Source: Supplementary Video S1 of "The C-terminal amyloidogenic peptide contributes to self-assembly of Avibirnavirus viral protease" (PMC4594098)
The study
The authors examine where the viral protease VP4 is found inside cells over time, which parts of the protein matter for this, and what VP4 does to the host cell. They use infected cells and cells transfected with normal or mutant VP4.

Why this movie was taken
It follows full-length, wild-type VP4 in living cells without the other viral proteins. DF-1 cells (a chicken fibroblast line) were transfected with pEGFP-wtVP4, so green marks VP4 carrying EGFP at its N terminus. The grey image appears to be transmitted light showing cell outlines. The methods say nuclei were stained with Hoechst 33342, but no separate nuclear colour is evident in the frames supplied. Single panel, live confocal microscopy at 37 °C and 5% CO2. Imaging began about 8 h after transfection, one image per minute for 768 min, played at 24 frames/s; the file repeats or drops some frames. No clock or scale bar is given.

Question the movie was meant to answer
Does the distribution of EGFP-VP4 within a living cell change over time, and if so, how and where?

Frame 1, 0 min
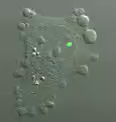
VP4 is the protease of infectious bursal disease virus. It uses a serine-lysine catalytic pair to cut itself out of the viral polyprotein, freeing pVP2 and VP3 for capsid assembly. In infected cells it forms needle-like type II tubules in both cytoplasm and nucleus, whereas EGFP-VP4 made from a plasmid formed mass-like aggregates instead [PMC4457844]. Here a chicken fibroblast makes EGFP-VP4 with no other viral protein. Whatever the protein does therefore reflects VP4 itself and the host's handling of it: synthesis by cytosolic ribosomes, self-association, transport and turnover. The experiment asks whether VP4 keeps one location or redistributes as it accumulates.

About 8 h after transfection, EGFP-VP4 is already concentrated in one small, compact focus. The focus lies in a smooth, granule-free area with two oval, nucleolus-like bodies, probably the nucleus, although no boundary is clear yet and no nuclear stain confirms it. It is probably a self-assembled cluster, though a misfolded aggregate or VP4 held in a vesicle would look alike. No other VP4 signal stands out, but this first image is too coarse to exclude a faint soluble pool. Rounded bodies, about twenty of them, line the margin, either blebs or poorly attached neighbouring cells; being present at the start, they cannot yet be blamed on VP4.

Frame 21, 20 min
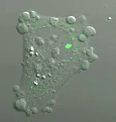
EGFP-VP4 now occupies two pools: the persistent compact focus and a fainter granular pool that emerges in the surrounding cytoplasm from about 7 min and keeps rising to 20 min. The first minutes sharpen as well, so the exact onset is uncertain, but the tail signal goes on rising after the picture has steadied. Ongoing synthesis therefore probably feeds this pool. The focus keeps its size and place, so the new VP4 appears mainly outside it.

The smooth oval now reads clearly as a nucleus, with a visible boundary and nucleolus-like bodies inside, and the focus lies within that outline. It is probably intranuclear, though one optical plane cannot exclude a position above or below. The rest of the nucleus remains dim, so VP4 there is either scarce or captured by the focus.

The marginal spheres swell, vanish and reappear within minutes, and some contain VP4. They are therefore mostly dynamic blebs of this cell, where cortical actomyosin pressure probably pushes out weakly anchored membrane.

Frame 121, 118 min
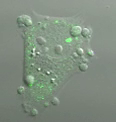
EGFP-VP4 in the cytoplasm condenses from a fine, faint haze into discrete bright puncta. A few stand out by 55 to 65 min while the haze is still strengthening. Many more appear between about 90 and 106 min, beside the nucleus and in the tail, and they hold that level to 118 min. Continued synthesis probably raises VP4 past a level where it self-associates at many sites. Capture in endosomes or autophagosomes, or misfolded aggregation, could look the same.

The first focus persists without visibly growing or shedding the puncta. Its position and the nucleolus-like bodies swing the same way, by roughly 12 and 9 degrees, at a constant separation, as if carried by one rotating nucleus. This strengthens an intranuclear position, though attachment to the nuclear surface would also fit. Its long axis does not follow: it levels out slightly in the opposite sense, so the focus is probably held in place but not rigidly oriented.

Blebs keep forming and disappearing, several with VP4 inside, but their number falls from about twenty at the start to about ten, while cytoplasmic VP4 rises. The cell stays spread and anchored, and VP4 accumulation has not visibly led to detachment.

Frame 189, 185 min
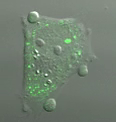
EGFP-VP4 in the cytoplasm coarsens: puncta become rounder and brighter, most clearly from about 150 to 162 min along the nuclear flank and in the tail, without becoming fewer. Typical punctum brightness rises by about two fifths, so small assemblies are probably gaining subunits or merging while new ones still appear. Loading into endosomes or autophagosomes would look similar, and I cannot follow individual puncta well enough to show fusion. A cluster beside the nucleus brightens up to about 174 min, then looks smaller, probably through dispersal or a focal shift.

Puncta border the nucleus but leave its interior almost clear, so this pool is cytoplasmic. The large focus keeps its distance and direction from the nucleolus-like bodies while the puncta rearrange around it, which supports an intranuclear site. Its long axis wobbles by some 10 to 20 degrees without matching movement of those bodies, so it may pivot or reshape locally.

Blebs dwindle from about ten to about four in most frames while the cell stays spread. Cortical instability is therefore easing, not escalating, as VP4 puncta grow.

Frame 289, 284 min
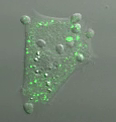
EGFP-VP4 keeps accumulating in the cytoplasm while staying split into two pools that do not visibly exchange material. The signal outside the focus grows by roughly a third over these 100 min. The number of puncta levels off at about forty, while each typically brightens, so synthesis still outpaces turnover and new VP4 probably joins existing assemblies or vesicles more than it starts new ones. The puncta keep rearranging, and by 251 to 267 min they trace the nuclear border more completely, leaving the interior almost clear. Assemblies or VP4-loaded vesicles this large could not pass nuclear pores, so they probably collect in the thin cytoplasm around the nucleus.

The large focus neither grows clearly nor captures a punctum. The nucleolus-like bodies turn a few degrees more and the focus moves round with them at the same distance, as an object inside the nucleus would. Its long axis meanwhile tilts back and forth by tens of degrees, so it probably rocks as a compact body within a small space.

Blebs number about four in most frames, ranging from three to eight, so the calmer cortex persists despite minute-scale bursts. Puncta appear in or over one bleb near the nucleus at 284 min, probably carried by inflowing cytoplasm. The cell remains spread.

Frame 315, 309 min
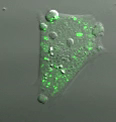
EGFP-VP4 remains divided between the cytoplasmic puncta and the single large focus, again with no visible exchange. The puncta regroup within minutes around an almost clear nucleus and are dense in the tail by 305 to 309 min. Local flow or transport probably moves them. Their sharper, coarser look at 309 min coincides with a change of field and focus, so it is not secure evidence of growth, nor is the cell's displacement evidence of migration.

The large focus looks slimmer and more rod-like at 309 min, but that may be the new optical plane. Smooth round bodies over the nucleus, beside the focus at 284 min and elsewhere at 305 min, vanish within minutes. They are probably blebs of the upper surface, which shows that overlying structures can project into the nuclear outline.

Blebs keep cycling, and one upper corner repeatedly swells, empties and swells again, suggesting persistently weak membrane-cortex attachment there. By 309 min puncta gather at its base, perhaps drawn in with the cytoplasm.

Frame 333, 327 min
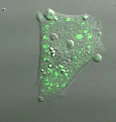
EGFP-VP4 keeps its two-pool arrangement, and the cytoplasmic pool now traces the nuclear edge more clearly. Puncta form a broken ring around a nearly clear nucleus and stay dense in the tail. On the flank nearest the large focus, a loose string of puncta at 315 to 318 min becomes a few rounder bodies by 327 min. Clustering or fusion could explain this, but so could movement through the optical plane, because I cannot follow individual puncta.

The large focus lies inside the visible nuclear boundary and stays near the two persistent nucleolus-like bodies, again favouring an intranuclear site. It becomes plumper by 315 min and stays oval, so the slim rod at 309 min was not lasting elongation. The compact body probably tilted or shifted in focus.

Blebs still form and vanish within minutes around the margin, some carrying VP4 puncta. They are probably passive cargo in inflowing cytoplasm. Where the large bleb beside the focus collapses, thin, wrinkled membrane remains spread, so the cell recovers locally without detaching.

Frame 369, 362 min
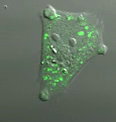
EGFP-VP4 keeps both pools, but the cytoplasmic puncta differ in how freely they move. A bright punctum at the nuclear flank and another along the upper nuclear border stay near the same sites throughout, whereas those in the tail regroup between frames. Puncta squeezed between nucleus and cell edge are probably confined or tethered, while the thicker tail allows more transport or flow. Tail puncta look coarser by 362 min; clustering or fusion could explain this, but a small focal shift could too.

The large focus tilts slightly yet holds its place relative to the nucleolus-like bodies, with no clear growth and no punctum joining it. The refractile granules below the nucleus, possibly lipid droplets, remain largely free of VP4, so they are not its main site of accumulation.

The tail tip swells into a bleb by 333 min that persists with fluctuating size, containing small VP4 puncta from 345 min. Other blebs turn over faster, and the cell remains spread.

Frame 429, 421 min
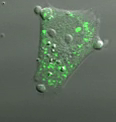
EGFP-VP4 in the cytoplasm gathers further in the tail, where puncta become denser and rounder from about 402 min. New assembly or transport from elsewhere could supply them, since I cannot trace individual puncta. Along the nuclear flank opposite the large focus, bright puncta remain at nearly the same site, supporting local confinement or tethering.

At 372 min a bleb with VP4 puncta at its base swells right beside the large focus, yet by 382 min it is gone and the focus is separate and little changed. Such close approach without merging fits a nuclear envelope between the two pools, though different depths would also explain it.

The upper-corner bleb is large and nearly free of VP4 at 412 min, but holds bright puncta by 421 min. Fluid cytosol probably inflates blebs first and larger assemblies follow, although a focal shift could mimic this. The tail-tip bleb is gone by 402 min and back by 421 min, so it recurs rather than persists as I suggested. The cell stays spread.

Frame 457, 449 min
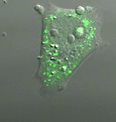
EGFP-VP4 consolidates at the nuclear shoulder nearest the large focus. A loose string of puncta there at 421 to 440 min becomes one compact, bright body by 444 min, with finer puncta strung below it, and the body is still present at 449 min. Clustering or fusion of assemblies is more plausible here than elsewhere because the body persists across frames, though vertical overlap could add to it. It stays separate from the large focus, consistent with a nuclear envelope between them.

A smooth sphere sits beside the focus at 426 min and is gone by 435 min; another covers the focus at 449 min. They are probably blebs of the upper surface, so the focus's broader, paler look at 449 min is likely optical rather than growth or dissolution, although a vacuole cannot be excluded.

The upper-corner bleb retracts by 426 min, leaving puncta at its base, as expected if cargo returns with the cytoplasm. The tail-tip bleb cycles again, and tail puncta look sparser by 449 min, so their earlier accumulation is not steady.

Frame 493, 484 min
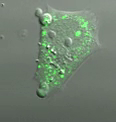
EGFP-VP4 at the nuclear shoulder now behaves more like a cluster of separate assemblies than a fused body. It looks compact at 473 to 479 min but is lobed and looser at 484 min, which weakens my fusion reading, although rotation or a focal shift could change its outline. It stays near the large focus without joining it.

The focus is a sharp oval again by 455 min, once the overlying sphere has gone. Its paler look at 449 min was therefore optical, and a transient bleb of the upper surface is favoured over a lasting vacuole. The focus keeps its size and its place relative to the nucleolus-like bodies, but its long axis turns from oblique, about 30 degrees from horizontal, to much steeper, about 55 to 65 degrees, around 469 min and mostly stays there. The nucleolus-like bodies do not turn with it, so the compact body probably pivots on its own.

The corner bleb below the focus swells at 455, 467 and 479 min and collapses between, suggesting repeated membrane detachment and actomyosin-driven retraction at one weak cortical site. It carries little VP4, whereas the upper-corner bleb at 484 min contains or overlies bright puncta, so VP4 loading is not required for blebbing. The cell remains spread.

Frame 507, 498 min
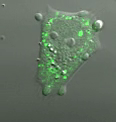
EGFP-VP4 at the nuclear shoulder loosens as the cortex beside it begins to bleb. The lobed cluster breaks into scattered puncta by 491 min, when blebs appear on the adjacent margin; a bleb overlies it at 496 min, and a smaller patch remains at 498 min. Cytoplasm flowing into and out of the blebs probably pulls loosely associated assemblies apart, although some may have left the optical plane. This supports a reversible cluster over a fused body.

The large focus keeps its size and its place relative to the nucleolus-like bodies, tilting slightly more upright, and stays separate even with the bleb alongside. Flow that rearranges the cytoplasmic pool does not reach it, as expected inside the nucleus.

Two tail blebs at 496 to 498 min hold mostly diffuse, weak VP4 signal, suggesting that a soluble or finely dispersed fraction persists and enters with the cytosol while larger puncta mostly stay behind. The upper-corner bleb deflates, reswells at 491 min and retracts again, and the cell remains spread.

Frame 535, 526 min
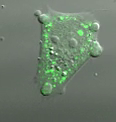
EGFP-VP4 at the nuclear shoulder re-forms a compact cluster by 504 min and holds it to 512 min, both while the neighbouring upper-corner bleb is present (504 to 506, 510 to 512 min) and while it is gone (508 min). The cluster spreads into lobes at 516 to 520 min, when that bleb is large. This supports a reversible gathering of separate assemblies, but blebbing next to it does not by itself set whether they gather. Local transport, tethering or cytoplasmic flow could all contribute, and focal shifts could change the outline.

The large focus goes on turning past upright: it is vertical at 504 to 512 min and leans the other way by 520 to 526 min, rounder but without clear growth. The nucleolus-like bodies barely turn, so the focus pivots on its own while keeping its place beside them. It remains separate from the shoulder cluster, so the two pools still show no exchange. Large smooth spheres lie over the nucleus at 502 and 510 to 512 min and leave it unchanged, as blebs of the upper surface would.

The corner below the focus blebs at 508 min, has recovered by 510 min and blebs again by 526 min, when another large bleb fills the tail tip with diffuse VP4 signal and some puncta. Assemblies can therefore enter along with the finer fraction. Bleb turnover continues without detachment.

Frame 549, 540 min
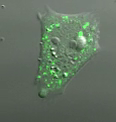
EGFP-VP4 keeps its two separate pools while the cortex goes through another round of blebbing and repair. The large corner bleb below the focus is gone by 528 min, the outer upper-corner bleb away from the focus collapses to a thin spike by 535 min, and by 540 min the margin beside the focus is wrinkled but spread. This fits rapid actomyosin-driven retraction that leaves surplus membrane behind.

The shoulder assemblies are scattered at 528 min, form two compact bodies beside a large bleb at 531 min, and are a tight, lobed pair at 540 min with no bleb there. Bleb size therefore still does not predict their dispersal, and local transport or tethering probably contributes.

The large focus swings part of the way back, from leaning to nearly upright by 538 min, without clear growth or exchange. At 540 min a smooth sphere overlaps its lower edge and a nucleolus-like body, probably an upper-surface bleb, so the smaller-looking focus need not mean VP4 loss. Tail puncta look fewer and more widely spaced by 540 min, probably through local regrouping.

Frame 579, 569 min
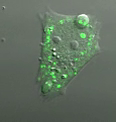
EGFP-VP4 at the nuclear shoulder moves independently of the large focus. The tight pair of assemblies separates by 549 min, gathers on the upper nuclear border at the base of a large bleb at 554 min, then spreads into a lobed row by 564 min after that bleb has gone. At 569 min another bleb contains or overlies the puncta. This fits reversible grouping along the thin perinuclear cytoplasm, driven by flow or transport, with no fixed link between blebbing and dispersal.

The focus is a full-sized oval once the overlapping sphere disappears by 549 min, so its smaller look at 540 min was optical. Its long axis swings from upright to nearly horizontal by 559 min, then partly back, while the nucleolus-like bodies hold their places. It probably pivots as a compact body within the nucleus, with no visible exchange.

Blebs alternate between the upper corners and tail. The tail bleb at 569 min shows diffuse VP4 and puncta, and the cell remains spread.

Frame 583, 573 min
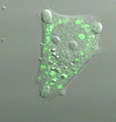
EGFP-VP4 assemblies stay by the nucleus while the cortex shifts its blebbing to other sites. Between 570 and 573 min the large bleb on the upper nuclear border disappears, and the puncta it contained or overlaid now form a short row of two or three groups along that border. They probably lay mostly at or beneath its base, although puncta drawn in and returned with the cytoplasm would end up similarly placed.

New blebs swell at both upper corners in the same few minutes. One is nearly free of VP4 despite dense puncta on the adjacent nuclear flank, and the other holds only small ones. This again fits fluid cytosol entering first while larger assemblies are held back. The tail bleb shrinks toward the tip, so local actomyosin retraction probably proceeds there as other sites give way.

The large focus tilts slightly, separate from the puncta and without clear growth. Its paler look follows a brighter transmitted-light background, so it is not evidence of VP4 loss. The cell remains spread.

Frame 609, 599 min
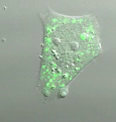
EGFP-VP4 in the tail is swept along as the cortex there gives way and recovers. The tail-tip bleb enlarges by 586 min with VP4 inside or over it, and by 590 min it has collapsed, leaving bright puncta crowded at the tip. Retraction probably gathers assemblies that entered with the cytosol. The neighbouring tail corner then blebs at 595 to 599 min with only weak signal, while puncta behind it are dense, so local cytoplasmic access probably decides which blebs are loaded.

Both upper-corner blebs present at 573 min have retracted or shrunk by 577 min. One corner swells again around 586 min and is flat by 599 min, with thin membrane still spread.

The large focus tilts between oblique and nearly horizontal without clear growth. Smooth spheres appear beside it at 582 min, over a nucleolus-like body at 595 min and against the focus at 599 min; the first two vanish within minutes, as upper-surface blebs would. At 599 min shoulder VP4 looks hazier and closer to the focus, but the overlying sphere and possible defocus prevent reading this as exchange.

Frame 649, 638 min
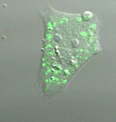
EGFP-VP4 in the tail resolves into fewer, rounder, more widely spaced puncta, while the tip is left thin and nearly empty by 631 to 638 min. The tip bleb at 625 min contains or overlies bright VP4 and is gone by 631 min, so retraction probably returns assemblies to the thicker cytoplasm. Clustering may add to the coarser look, but I cannot follow individual fusions.

One refractile granule in the tail has a bright VP4 patch beside it throughout, as it has had since about 430 min, although the granule chain nearer the nucleus stays clear. Most granules lack VP4, but this one may be a vacuole or lysosome that captures or tethers it, and such long persistence makes chance overlap in depth less likely.

The large focus is separate and sharp by 606 min, so the haze at 599 min was not exchange. It turns from rounded to nearly horizontal without clear growth. Blebbing moves between corners, including a large bleb with little VP4 at 618 min, and the cell remains spread.

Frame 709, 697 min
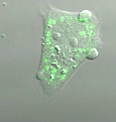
EGFP-VP4 assemblies stay in the cytoplasm around the nucleus while blebbing moves around the whole margin. Where dense puncta border the nucleus, VP4 sits at the base of a bleb or overlies it, as at one upper corner at 687 min and the other at 697 min. The blebs at the tail tip and tail side from 668 min, and at the corner below the focus at 697 min, hold little VP4. Loading therefore probably depends on how many assemblies lie nearby and whether cytosol can carry them in.

The large focus changes from a nearly horizontal oval to a rounder one by 677 to 687 min, probably by pivoting toward the viewer, though reshaping is possible. It keeps its place beside the nucleolus-like bodies. A bright body touching it at 668 min is gone by 677 min, as with earlier upper-surface blebs, and no exchange with the puncta follows.

The tail granule keeps its VP4 patch, favouring real association over chance overlap. The cell remains spread.

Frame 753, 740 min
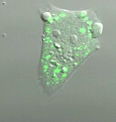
EGFP-VP4 around the nucleus regroups from a nearly continuous granular band along the upper nuclear border at 712 to 726 min into fewer, rounder, well-separated bodies by 740 min, mainly along that border and at the shoulder beside the large focus. Loosely associated assemblies probably cluster again in the thin perinuclear cytoplasm. Similar groupings came apart earlier, so this need not be lasting fusion, and a small focal shift could sharpen them.

The large focus is oblong until about 730 min and rounder by 735 to 740 min, with no clear growth, favouring pivoting over lasting reshaping. It stays separate from the shoulder bodies, even when they come close at 723 to 725 min.

Smooth spheres keep appearing over and around the nucleus, each gone or moved within about 4 min and at changing sites: over the focus at 709 and 715 min, beside a nucleolus-like body at 719 min, at the lower nuclear flank at 727 min and over that nucleolus-like body at 735 min. The focus reappears intact each time, as expected if blebs of the upper surface pass over it. Several weak spots therefore exist on the upper cortex, not one recurring site. Marginal blebs also keep cycling, and the cell is still spread late in the recording.

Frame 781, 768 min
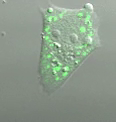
EGFP-VP4 around the nucleus keeps regrouping reversibly to the end. The separate bodies of 740 min give way to a more continuous band along the upper nuclear border by 754 min. They gather into a compact shoulder cluster at 763 min and form a broken row at 768 min, so the earlier coarsening was not lasting fusion. Along the outer side of the tail the signal becomes finer and hazier by 768 min; dispersal or a focal shift could explain this, while the granule-associated patch persists.

The large focus goes from oblong to rounder without joining the puncta, again consistent with pivoting. A sphere abuts it at 745 min and is gone by 749 min. The large bleb at the corner below it, present at 754 min, has collapsed by 759 min, leaving spread membrane.

Overall, VP4 goes from one detectable focus, probably intranuclear, to that focus plus abundant, mobile cytoplasmic assemblies. Their separate persistence suggests independent assembly, though their composition is unknown. The cell blebs throughout without detaching; without a control cell, VP4 cannot be blamed.

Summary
VP4 expressed without other viral proteins built up as two spatially separate pools in a living fibroblast. At 0 min (about 8 h after transfection), EGFP-VP4 was obvious only as one compact focus within the nuclear outline. A faint cytoplasmic signal emerged within about 10 min and strengthened, with a few puncta by 55 to 65 min and many by 90 to 106 min. Their number levelled off near forty by about 200 min, while they kept brightening, probably as continued synthesis fed existing assemblies, although uptake into vesicles would look similar. Signal outside the focus rose until roughly 480 min, then flattened; a brighter transmitted-light setting from 573 min prevents judging loss after that.

From about 150 min, puncta bordered an almost clear nucleus and filled the tail, repeatedly gathering and dispersing to 768 min, so most late clusters were reversible groupings. The focus showed no clear growth and no visible exchange with the puncta. Blebs formed and retracted throughout, but fell from about twenty at the start to about four by 160 min as VP4 accumulated, and the cell stayed spread.

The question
Yes: EGFP-VP4 goes from one obvious focus to that focus plus abundant cytoplasmic puncta. The 0, 20, 90 to 106 and 150 to 185 min frames show the main change; 309, 484, 573 and 768 min show the two-pool pattern persisting with local regrouping.

The movie answers whether and where the distribution changes, but how only partly. New synthesis, assembly and transport cannot be separated, and nothing visibly crosses the nuclear border. The focus predates imaging, so its origin is unseen. Its intranuclear position is well supported: over the first 300 min it moved round with the rotating nucleolus-like bodies, both by about 18 degrees, at constant distance. Attachment to the nuclear surface would look the same, and there is no nuclear stain or depth series here. Infected cells are known to form VP4 structures in cytoplasm and nucleus [PMC4457844]. A shift of field and focus at 309 min limits size comparisons. This is one cell, without an EGFP-only control, but the paper's companion movie of EGFP-VP4-CΔ2 shows diffuse signal in cytoplasm and nucleus, so EGFP does not by itself impose puncta; several of those cells shrink or round up.

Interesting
First, the focus pivots independently. Between about 465 and 580 min its long axis turns, with one partial reversal, by roughly 140 degrees, from oblique through upright to nearly horizontal, while the nucleolus-like bodies turn only a few degrees. It may be a stiff assembly loosely confined in the nucleoplasm. I am fairly sure of the orientation change in projection, less of the site. Three-dimensional imaging with a lamina marker, photobleaching and electron microscopy would test site, exchange and structure.

Second, some blebs contain little VP4 while others contain or overlie diffuse signal or puncta. Fluid cytosol may enter first while large assemblies are held back by size or tethering. My confidence is moderate. Blebbing eases while VP4 rises, so a simple dose effect of VP4 on blebbing is unlikely, and recovery from transfection or handling is an alternative. Membrane and inert cytosolic markers, with fast volume imaging, would test loading; myosin inhibition and EGFP-only or protease-dead VP4 would show what drives blebbing.

Third, one tail granule keeps a VP4 patch beside it from about 430 min, while most granules stay clear. It may be a degradative compartment capturing VP4. My confidence is low to moderate, because overlap in depth is possible. Lysosome, autophagosome and lipid-droplet markers, with a lysosomal inhibitor, would help.

